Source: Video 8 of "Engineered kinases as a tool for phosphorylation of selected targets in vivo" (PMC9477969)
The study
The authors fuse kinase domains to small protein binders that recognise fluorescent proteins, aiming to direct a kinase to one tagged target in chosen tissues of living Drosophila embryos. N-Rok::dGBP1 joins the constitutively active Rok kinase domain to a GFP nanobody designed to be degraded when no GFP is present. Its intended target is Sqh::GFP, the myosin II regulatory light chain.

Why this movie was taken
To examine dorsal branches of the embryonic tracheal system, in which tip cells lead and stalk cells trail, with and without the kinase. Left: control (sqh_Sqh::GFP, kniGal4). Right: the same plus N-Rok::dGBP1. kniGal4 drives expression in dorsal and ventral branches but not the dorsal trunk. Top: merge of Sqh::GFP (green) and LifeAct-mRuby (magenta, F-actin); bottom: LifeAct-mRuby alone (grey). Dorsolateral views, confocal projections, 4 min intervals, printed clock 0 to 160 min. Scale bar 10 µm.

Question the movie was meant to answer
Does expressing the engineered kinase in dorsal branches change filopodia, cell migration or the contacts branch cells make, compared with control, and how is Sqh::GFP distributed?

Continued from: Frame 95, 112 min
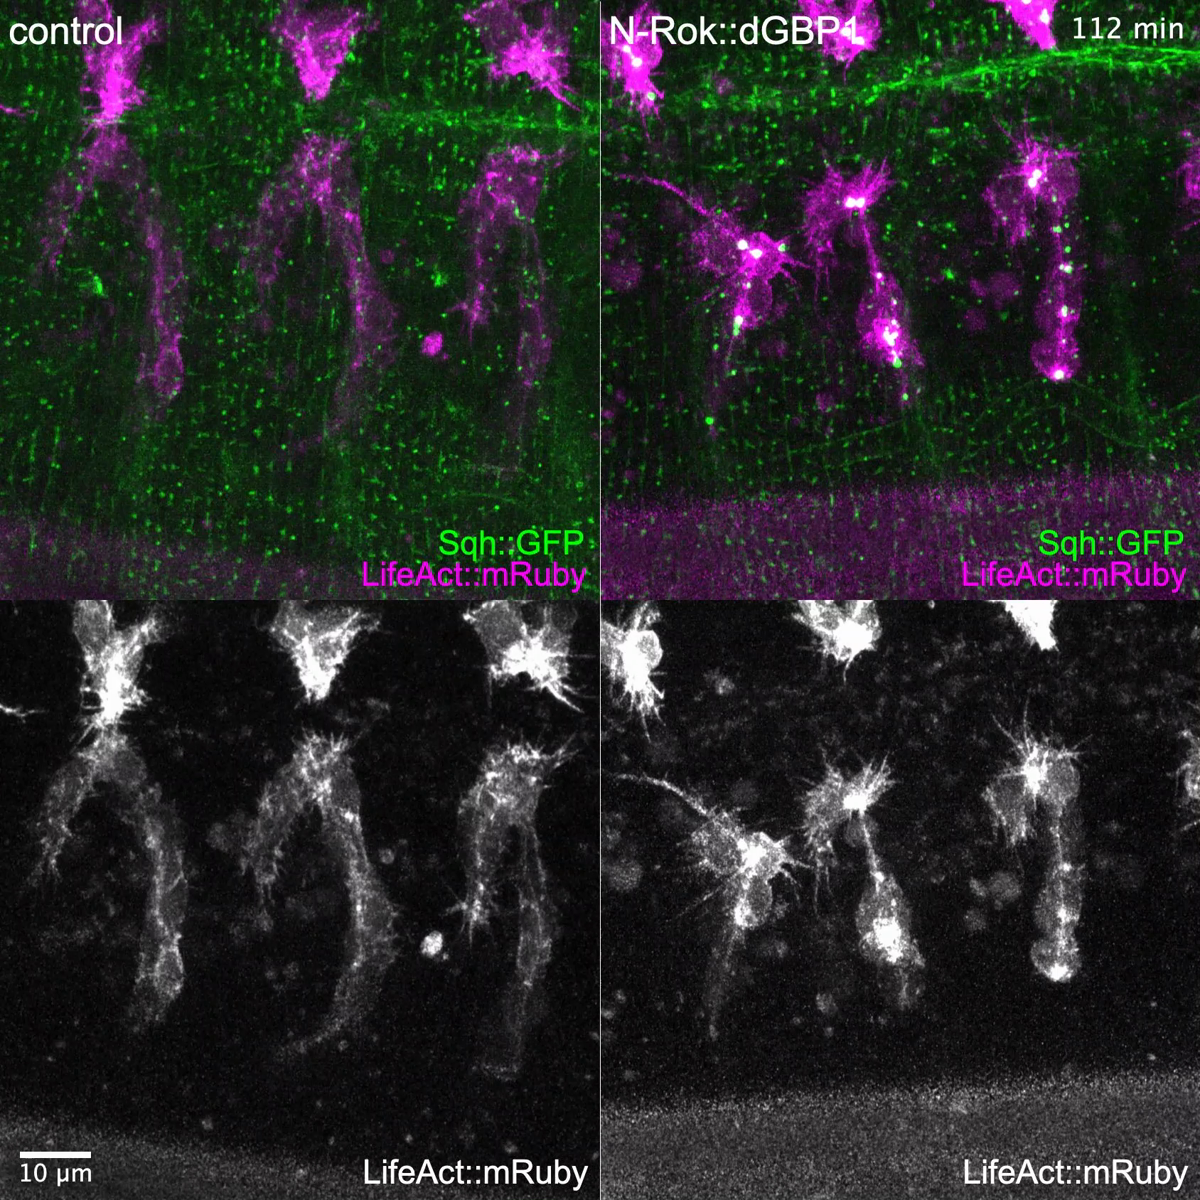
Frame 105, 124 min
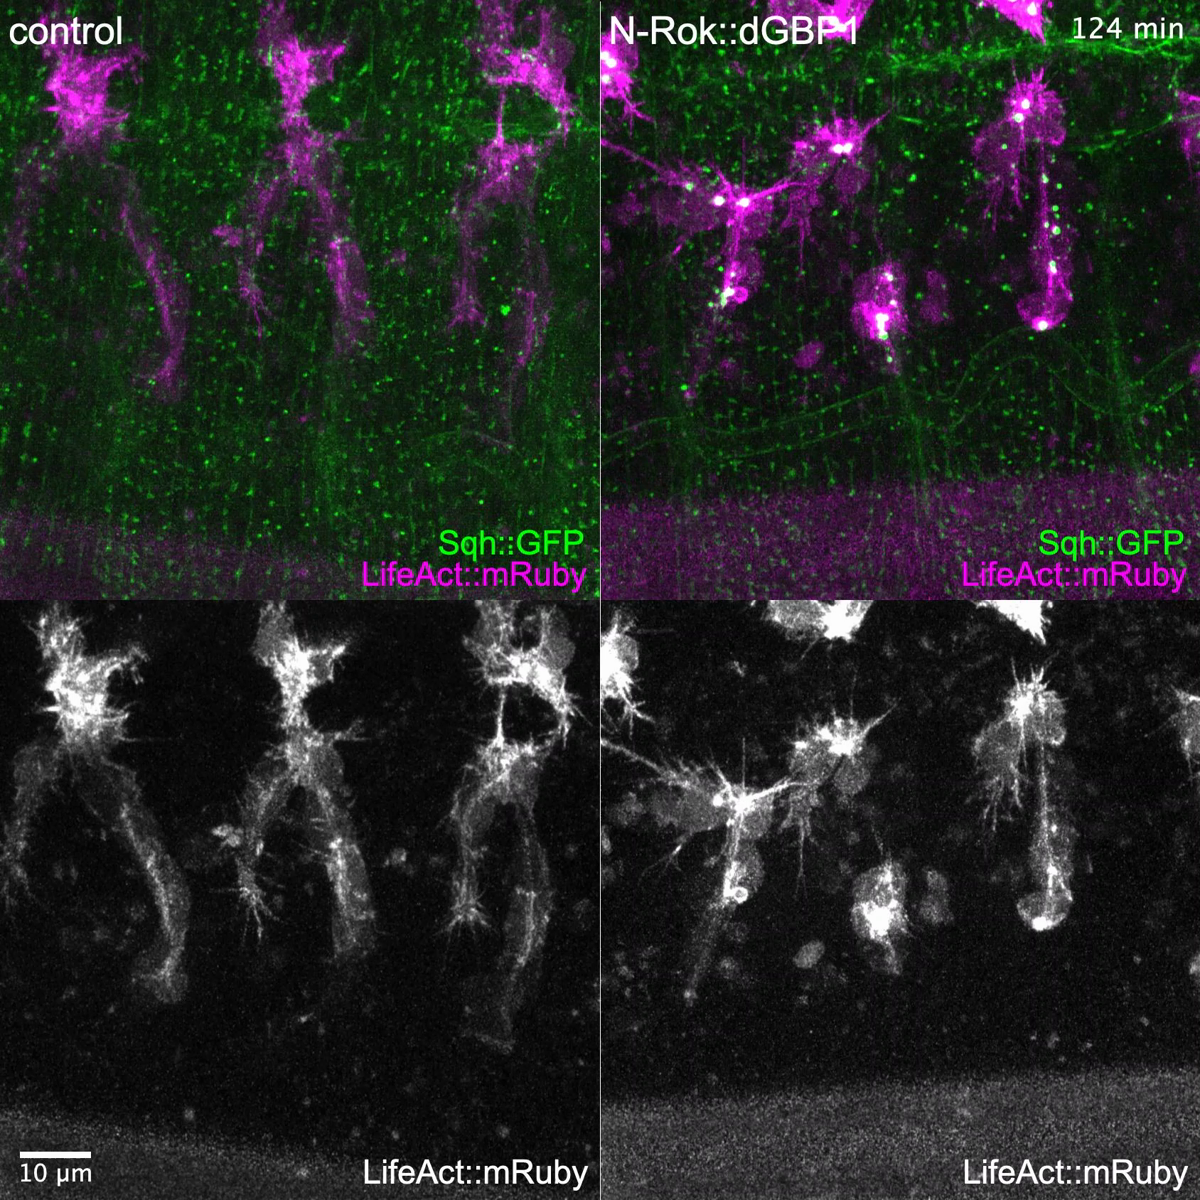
The middle kinase-expressing branch appears to have broken between its leading tip cells and trailing stalk cells. The linking strand is clear at 112 min, thins by 116 min and is no brighter than background at 120 and 124 min. The stalk stays almost in place, keeping a short pointed remnant and compacting around its Sqh::GFP/F-actin foci, while the tip advances about 4 µm on the seam, so the foci in tip and stalk move from 19 to 25 µm apart. Myosin-driven contraction of the stalk probably opposed tip traction until the cell contact failed, though a tether too thin or dim for LifeAct could remain. The separated tip still makes filopodia and moves, so losing its followers doesn't stop it.

The middle and posterior kinase tips both carry ventral, filopodia-bearing arms like the controls' probable terminal cells. The anterior group's F-actin spike again reaches the middle tip at its arm, supporting repeated, unstable lateral contacts. The posterior branch lengthens by only a micrometre or two through a thin, foci-studded neck; its tip nears the seam.

All three control branches now meet partners: the first broadly, the second through a widening neck, the third through a thin F-actin bridge. Their stalks stay continuous.

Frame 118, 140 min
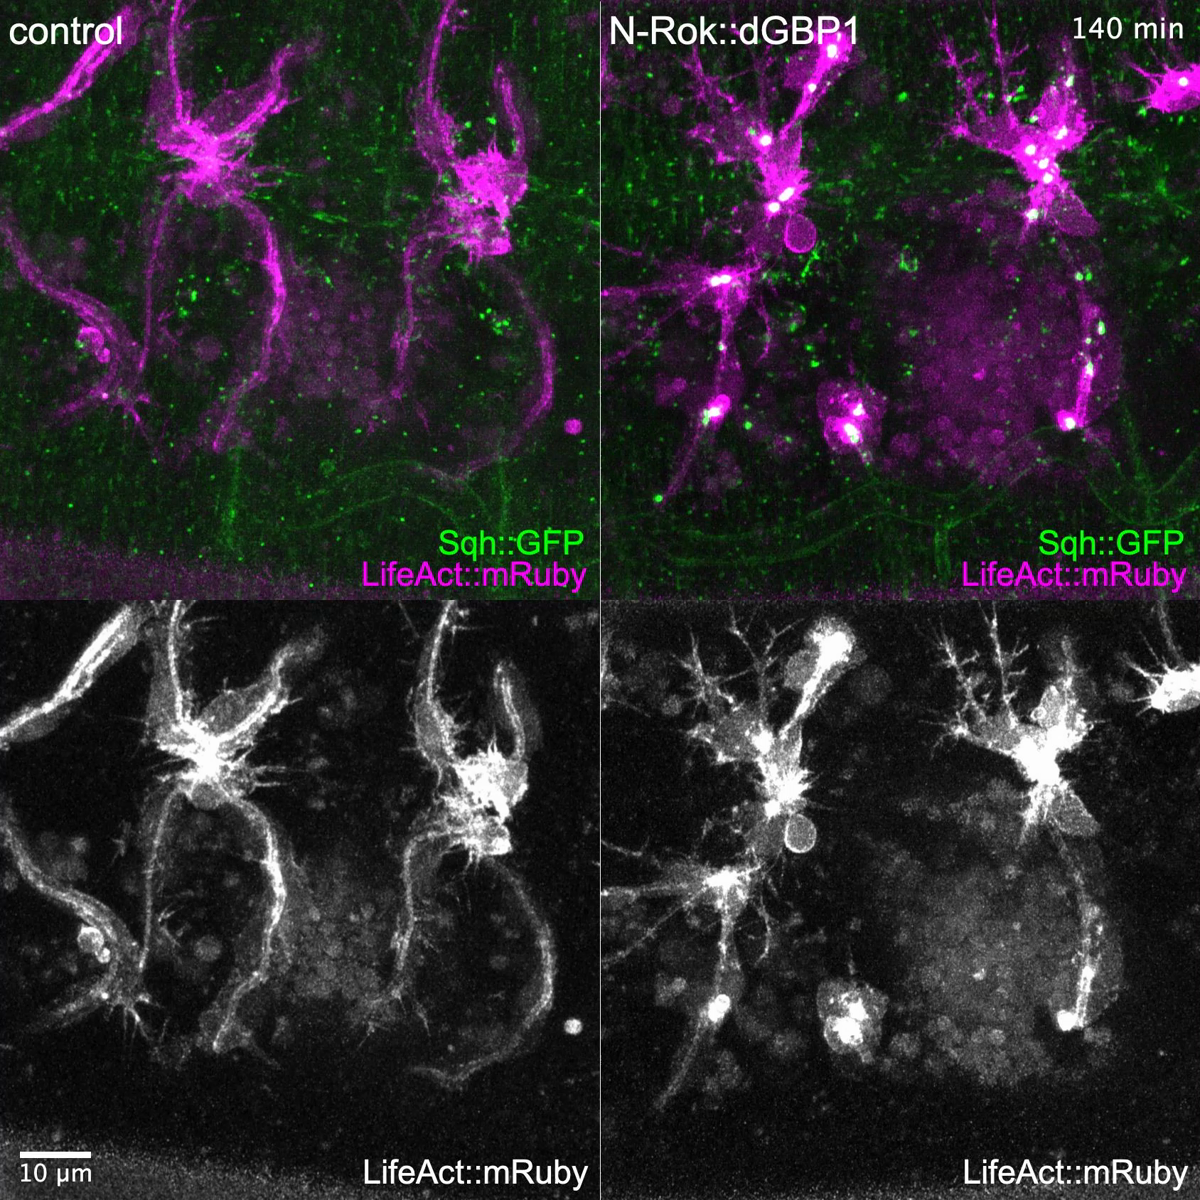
Kinase-expressing tip cells do reach the midline and meet partners, so excess myosin disrupts branch integrity more than the final contact. The middle tip narrows its gap and from 132 min touches the contralateral branch through a filopodial bridge, stronger at 136 min. The posterior tip still faces a gap at 136 min; by 140 min both appear joined to partners. The view moves abruptly and looks deeper at 140 min, so the timing of the posterior join is uncertain.

The middle stalk remains a compact, focus-filled island, supporting separation from its tip. The rounded lobe that has trailed this tip since about 100 min becomes a sharp, actin-rimmed sphere from 132 min, probably a contracted or detached cell. The posterior stalk is a thin F-actin line near the tip, with a wider, dim body around its foci toward the base. Sqh::GFP foci gather at both midline contacts, so myosin stays clustered even there.

In controls, the second and third contacts broaden into compact, filopodia-rich junctions, while long ventral arms, probably terminal cells, thin and extend. Continuous F-actin lines run along their stalks, perhaps apical actin lining lumens, though neither lumens nor junctions are marked.

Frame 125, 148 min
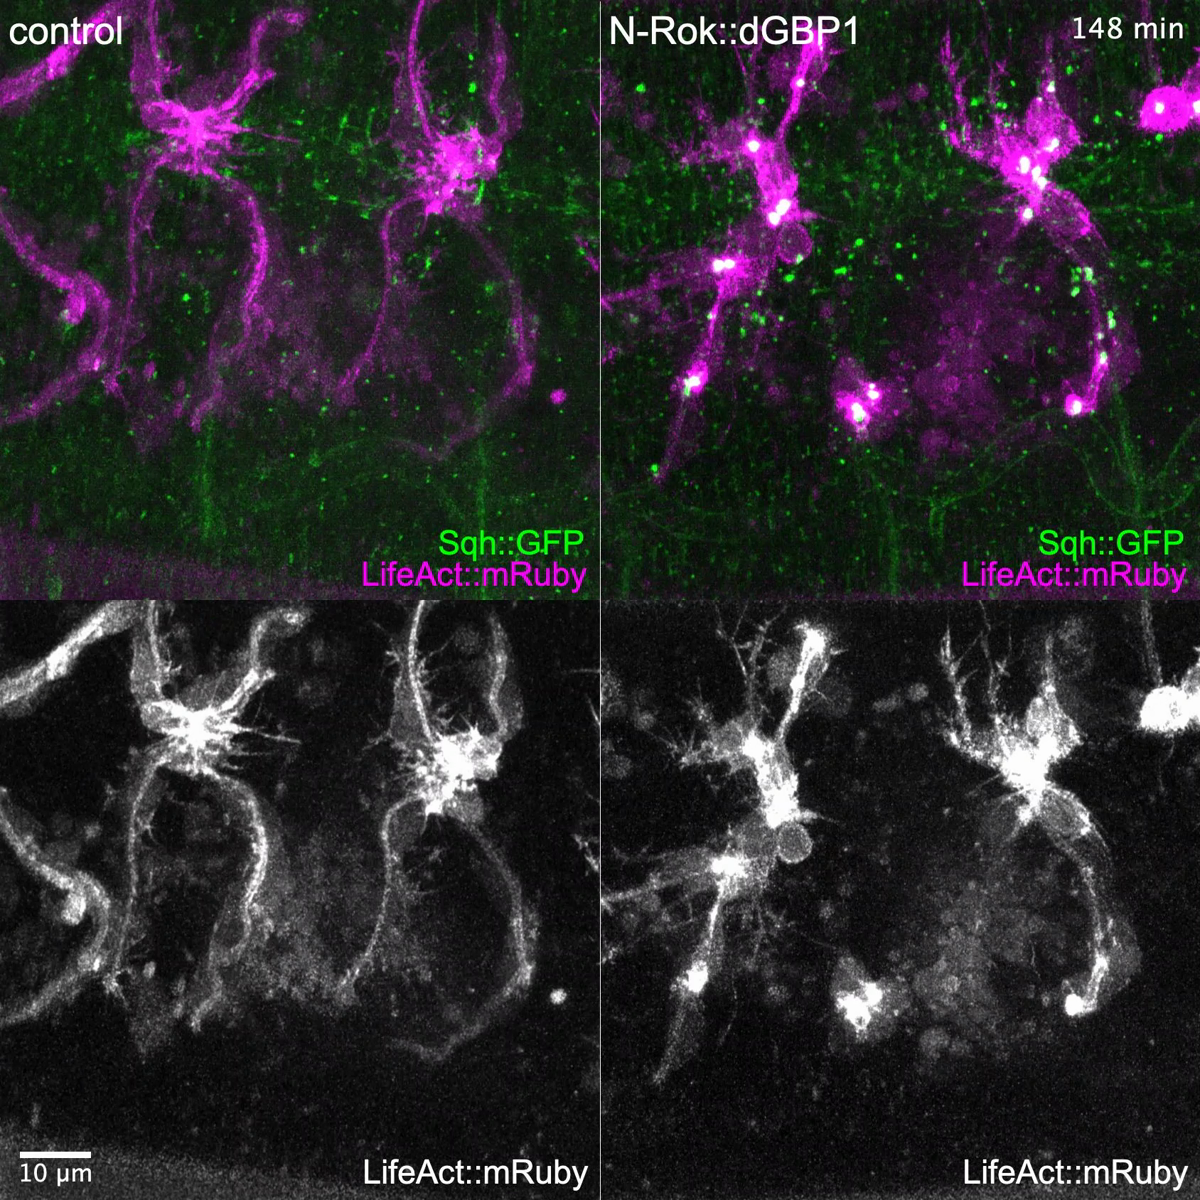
Control branches are consolidating their midline contacts while their probable terminal cells keep growing. The posterior junction draws in its ventral extension and becomes rounder, and two ventral arms lengthen by roughly 3 to 4 µm, each with a continuous F-actin core and short filopodia. Actin polymerisation probably drives this outgrowth. The arm from the second branch now runs down to the stalk of its anterior neighbour and overlaps or touches it, so branch cells can come alongside a neighbour without the kinase.

Both kinase-expressing midline contacts persist for these 8 min with their Sqh::GFP foci, so the joins seen at 140 min were not momentary overlap. The posterior branch remains connected, its stalk running up past a rounded lobe behind the tip.

The middle stalk stays an isolated, focus-filled island with no visible link to its former tip. Instead, the anterior group lies against the rounded body behind that tip, probably another lateral contact, though overlap in projection is possible.

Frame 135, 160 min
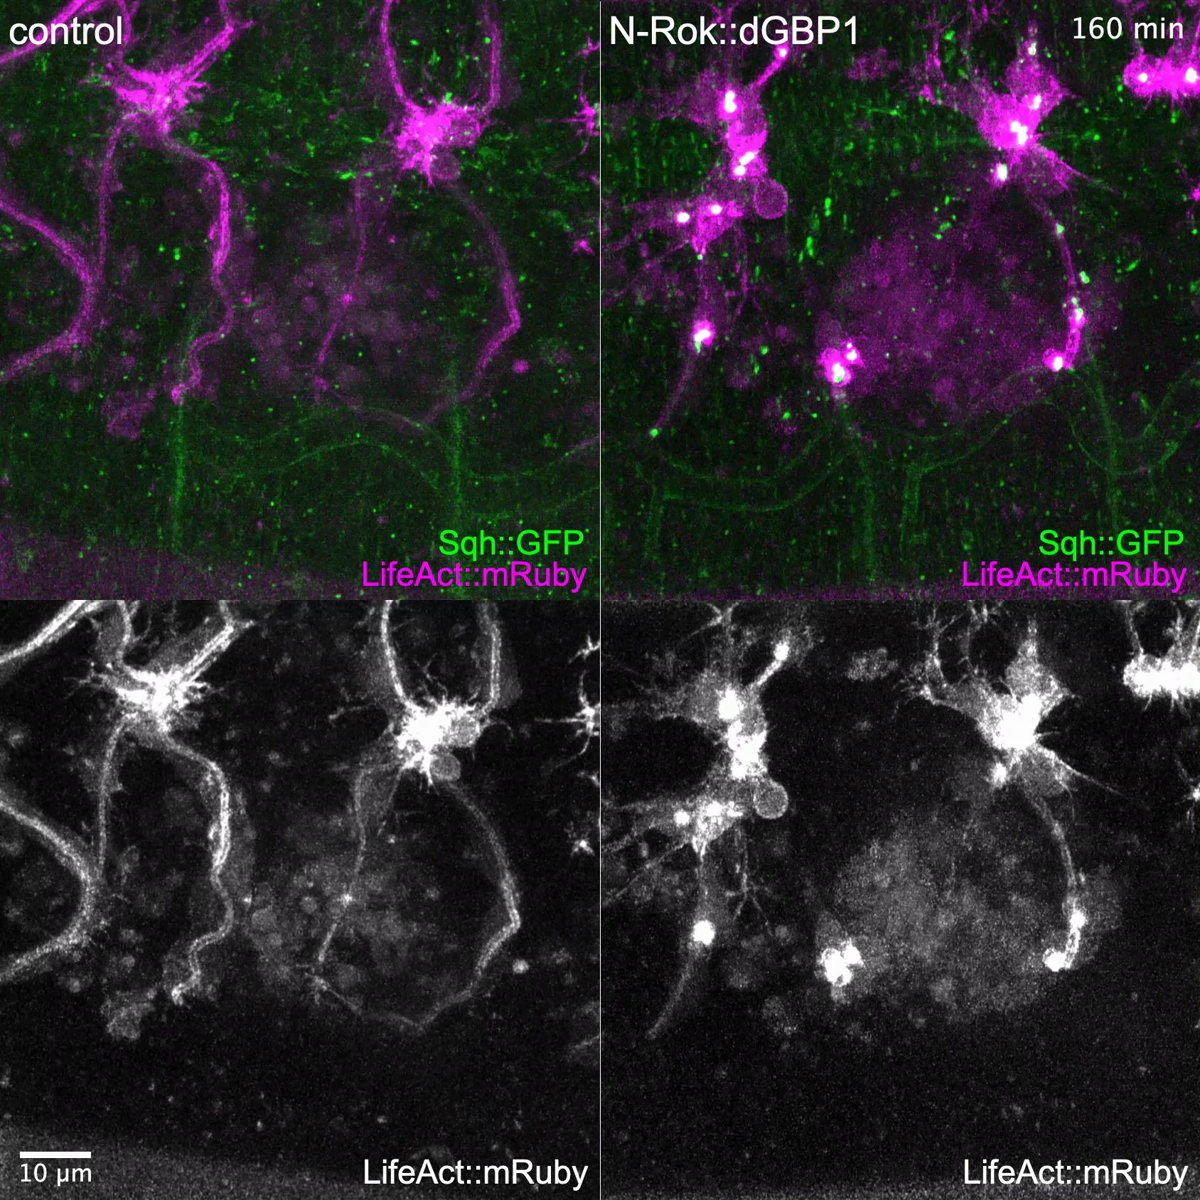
Control branches are finishing as continuous tubes. By 160 min several show clear paired F-actin lines along their length, strengthening the idea of apical actin around a lumen, although no lumen or junction marker confirms it. The stalk beneath the first visible midline junction has kinked into a sinuous course. Its traced length, about 48 to 50 µm, grows only about as much as the distance it spans, so the bends need not mean excess growth; slack or shifting depth could also produce them.

Kinase-expressing tips keep their midline contacts for another 12 min and still make filopodia, with Sqh::GFP foci in place. Their stalks don't recover: the middle one remains a compact island about 30 µm from its tip with no visible link, and the posterior one stays connected but gains no measurable length. In the anterior group, F-actin between the upper body and lower focus thins to a dim strand at 160 min, perhaps starting another separation, although a focal shift could exaggerate this. Excess myosin thus spares protrusion and midline contact more than stalk integrity.

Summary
Dorsal-branch tip cells crawl toward the midline on actin-rich filopodia, and their traction probably stretches the trailing stalk cells into a tube. Recruiting active Rok to Sqh::GFP probably raises stalk contractility against that pull.

At 0 min both genotypes are compact, filopodia-bearing groups, but kinase-expressing branches already hold Sqh::GFP/F-actin foci, which persist throughout. The middle branch's focus divides by 36 min. By 48 min an F-actin strand links two neighbouring kinase branches; such lateral contacts later loosen and re-form. Controls have elongated by 64 min, send out probable terminal-cell arms by 80 min and meet partners between 108 and 124 min. By 160 min paired F-actin lines run along continuous stalks, suggesting lumens.

In the kinase embryo the middle branch's tip-stalk link thins from 100 min and is lost from view by 120 min. Its stalk compacts into an island while its tip moves on. The posterior branch stays connected through a thin, foci-studded stalk that lengthens little after 88 min. The middle tip touches its contralateral partner by filopodia from 132 min, and both tips appear joined by 140 min, still carrying foci.

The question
The movie answers partly. Sqh::GFP redistribution is clear: bright foci overlap F-actin in kinase branches, while in control branches Sqh::GFP is about as bright as the tissue around them (0, 48, 80, 124 and 160 min). Filopodia are not abolished and tips reach the midline, but filopodia number was not measured. Kinase tips lie further from the seam at 100 min (about 15 against 5 µm) and meet partners later, but raw timing cannot be compared, because dorsal closure was less advanced in the kinase embryo at 80 min and in other work closure brings tips to the midline [PMC5117212]. Contacts do change: stalk and tip separate in one branch (124, 160 min) and neighbours touch laterally (48, 124 min), while midline contacts still form. With one embryo per genotype and no junction, membrane or phospho-Sqh marker, cause and frequency remain open.

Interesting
1. The middle tip keeps protruding and meets its partner after visibly losing its stalk, so tips may not need followers to migrate. I am moderately confident, since a dim tether could remain and the epidermis may carry the tip. A related case is constitutively active Diaphanous, which leaves tip filopodia but stops stalk cells elongating [PMC7729023]; those branches, unlike this tip, stay short of the midline. A membrane marker and laser cutting of control stalks would test this.

2. Foci are discrete, long-lived and spaced along the stretched posterior stalk, rather than uniform or pulsing. In the study's companion movies, foci sit mostly at adherens junctions, and a kinase-dead version of a related binder makes almost none. Kinase-driven clusters at cell contacts therefore look more likely than passive aggregates, which would explain why contacts within branches fail. I am moderately confident. Kinase-dead N-Rok::dGBP1 in these branches, phospho-Sqh staining, FRAP and Rok-domain inhibition would test it.

3. Kinase branches make repeated lateral contacts with neighbours from 48 min. Controls show none during elongation, although a probable terminal-cell arm overlaps its neighbour's stalk from 140 min, so some lateral contact is normal later. The kinase tips also grow such ventral arms, and the anterior group's spike meets one. Contracted, poorly elongated branches may keep protrusions near each other, or stalk cells may behave like tip cells. Confidence is low to moderate because projections can overlap. E-cadherin imaging, tip-fate markers and counts across embryos would test this.

